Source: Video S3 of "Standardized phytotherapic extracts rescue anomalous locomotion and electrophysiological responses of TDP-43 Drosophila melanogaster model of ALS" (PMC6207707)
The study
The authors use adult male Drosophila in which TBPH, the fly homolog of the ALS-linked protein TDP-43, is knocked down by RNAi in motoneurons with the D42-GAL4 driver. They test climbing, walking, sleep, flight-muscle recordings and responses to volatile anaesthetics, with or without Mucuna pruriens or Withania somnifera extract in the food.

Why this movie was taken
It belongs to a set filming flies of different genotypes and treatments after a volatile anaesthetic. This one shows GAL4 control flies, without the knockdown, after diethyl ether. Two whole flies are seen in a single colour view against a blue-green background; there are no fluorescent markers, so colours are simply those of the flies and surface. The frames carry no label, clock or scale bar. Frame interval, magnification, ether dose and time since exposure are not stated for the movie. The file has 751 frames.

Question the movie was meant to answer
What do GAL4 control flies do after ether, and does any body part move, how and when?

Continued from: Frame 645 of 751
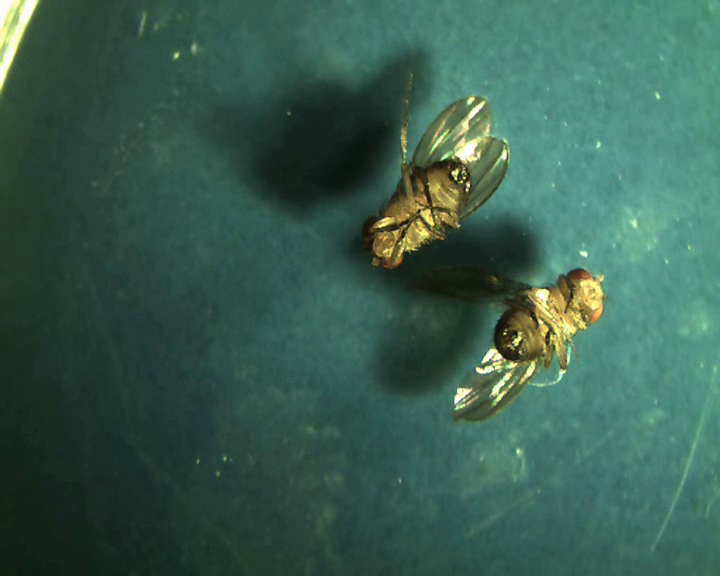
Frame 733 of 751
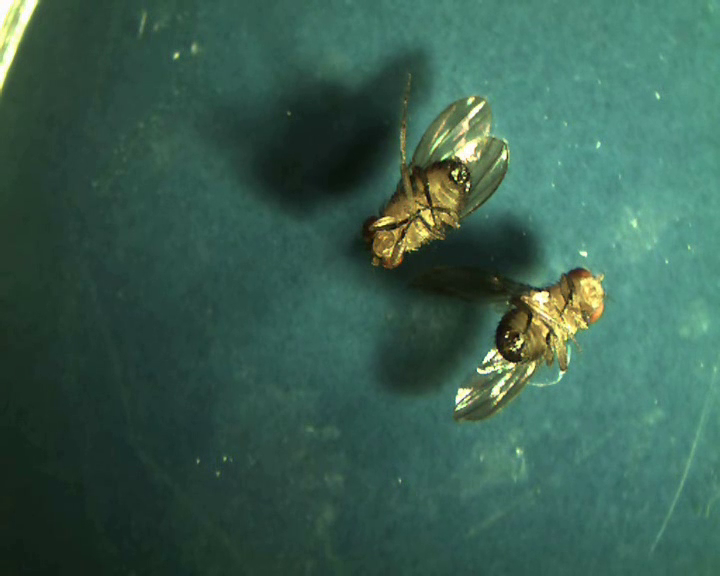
The lower fly's abdomen makes its largest displacement so far, yet no recovery follows. Over the first third of the interval the abdomen swings toward the thorax, and a dark curved band appears at its base and remains. A smaller step follows just after the middle, when the band and the glint on the tip change again. The near wing shifts only marginally early on, so a whole-body roll does not explain it. Segmental muscles probably bent the abdomen; a body-cavity pressure change is still possible. Because the pale leg segments keep lying across the thorax meanwhile, part of what I earlier read as several leg joints moving may have been abdominal bending.

Late in the interval, the legs over the thorax shift again while the abdomen changes less, so leg output persists as well. It stays piecemeal, with single parts moving at separate times.

The upper fly's hind leg stays extended, and its femur and outer leg drift a few degrees further from the wing. Weak tonic drive or joint stiffness would each explain this slow, one-way drift. Its foreleg keeps covering much of the near eye.

These controls still show slow, local movements but no righting, stepping, wingbeat or visible leg shaking, although fast tremor could be missed.

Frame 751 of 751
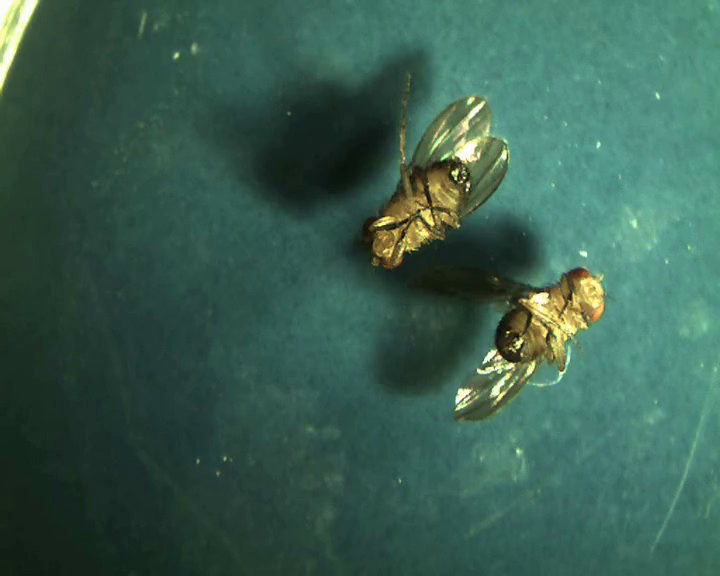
Ether still holds both control flies below coordinated movement as the movie ends, but the lower fly is not quite still. The legs lying over its thorax shift again and its head tips slightly in the first part of the interval, while the wings hold position. The dark abdominal tip changes its glint a little, at most one more small tilt. Weak activity in a few leg and neck muscles is the likeliest cause. The upper fly's hind leg remains extended without clear further movement, which weak tonic drive or joint stiffness would each explain.

Across the movie, then, these control flies show slow movements that reverse: the upper fly's hind leg folds across the abdomen and reopens, its forelegs fold away from the face and return, and the lower fly repeatedly shifts its legs, head and abdomen. Reversal argues that some motoneurons and their synapses keep working under ether. I saw no visible vigorous leg shaking, wingbeat, stepping or righting. My earlier suggestion that anaesthesia was lightening remains unproven, because slow movement was present from the start and local activity never built into recovery; fast tremor could also have been missed.

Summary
In a fly, brain and ventral nerve cord circuits drive motoneurons that excite leg, wing and abdominal muscles; righting and walking require these outputs to be coordinated. Ether probably depresses central excitability, synaptic transmission or both. Both control flies stay on their backs or sides throughout, but slow movement is present from the start. The upper fly's probable hind leg first lies along the near wing, creeps inward, folds across the abdomen between about frames 85 and 130, stays folded to about 250, then reopens by 343 and stays out, drifting slowly to 751. The knee closes and opens through more than 100 degrees while the femur stays nearly still. The same fly's forelegs slide across the face, fold inward by about 400 and return by about 560. The lower fly shifts its near wing at 47 to 57, moves legs at about 57 to 61, 205 to 225 and 450 to 480 and again later, tips its head repeatedly by small amounts, and bends its abdomen from about 370 onward. Reversal suggests that some motor units still work, although elastic recoil, fading tone or body-cavity pressure could contribute. Neither fly rights itself, steps or beats its wings. Recovery is therefore not shown. Real times are unknown.

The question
After ether, these GAL4 controls stay down but are not still. The upper fly folds one probable hind leg (about 85 to 130), reopens it (about 250 to 343) and holds it to 751; its forelegs fold inward (343 to 401) and return (475 to 561). The lower fly makes small wing, leg and head shifts, and its abdomen tilts and returns in small steps (about 405, 487, 577, 613 and 645 to 700). I saw no vigorous, repeated leg shaking. The authors describe these flies as showing no particular movement; that fits if it means no shaking. Their companion movie of knockdown flies after ether shows abrupt jerks of the whole body and legs within a few frames, unlike the slow drifts here. The movie answers well which parts move and in what order, but not real speed, fast tremor, or active versus passive cause, and two flies cannot show how typical this is.

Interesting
First, the upper fly's hind leg folds, holds, reopens past its starting angle and stays out, once in the whole movie. Slow flexor and extensor motoneurons may alternate under ether, since slow tibial flexor motoneurons fire even at rest in other work [PMC7347388]. The movement is certain; its cause is not. Leg electromyography, or calcium imaging of flexor and extensor motoneurons, could test this, with freshly killed flies as a passive control.

Second, the lower fly's abdominal tip tilts, returns and tilts again, and later the whole abdomen swings toward the thorax. Intermittent abdominal motor output is plausible, but gut, heart or pressure changes could do this. I am confident of the movement. Side-view filming with abdominal nerve recording or silencing would test it.

Third, the changing exposure of the upper fly's eye comes from forelegs crossing it, because the antenna hardly moves. Both forelegs fold inward just after the hind leg has reopened, hinting at a spread of weak activity between leg circuits. With one sequence in one fly, chance timing is equally possible; filming many flies and scoring the order of leg movements would tell.

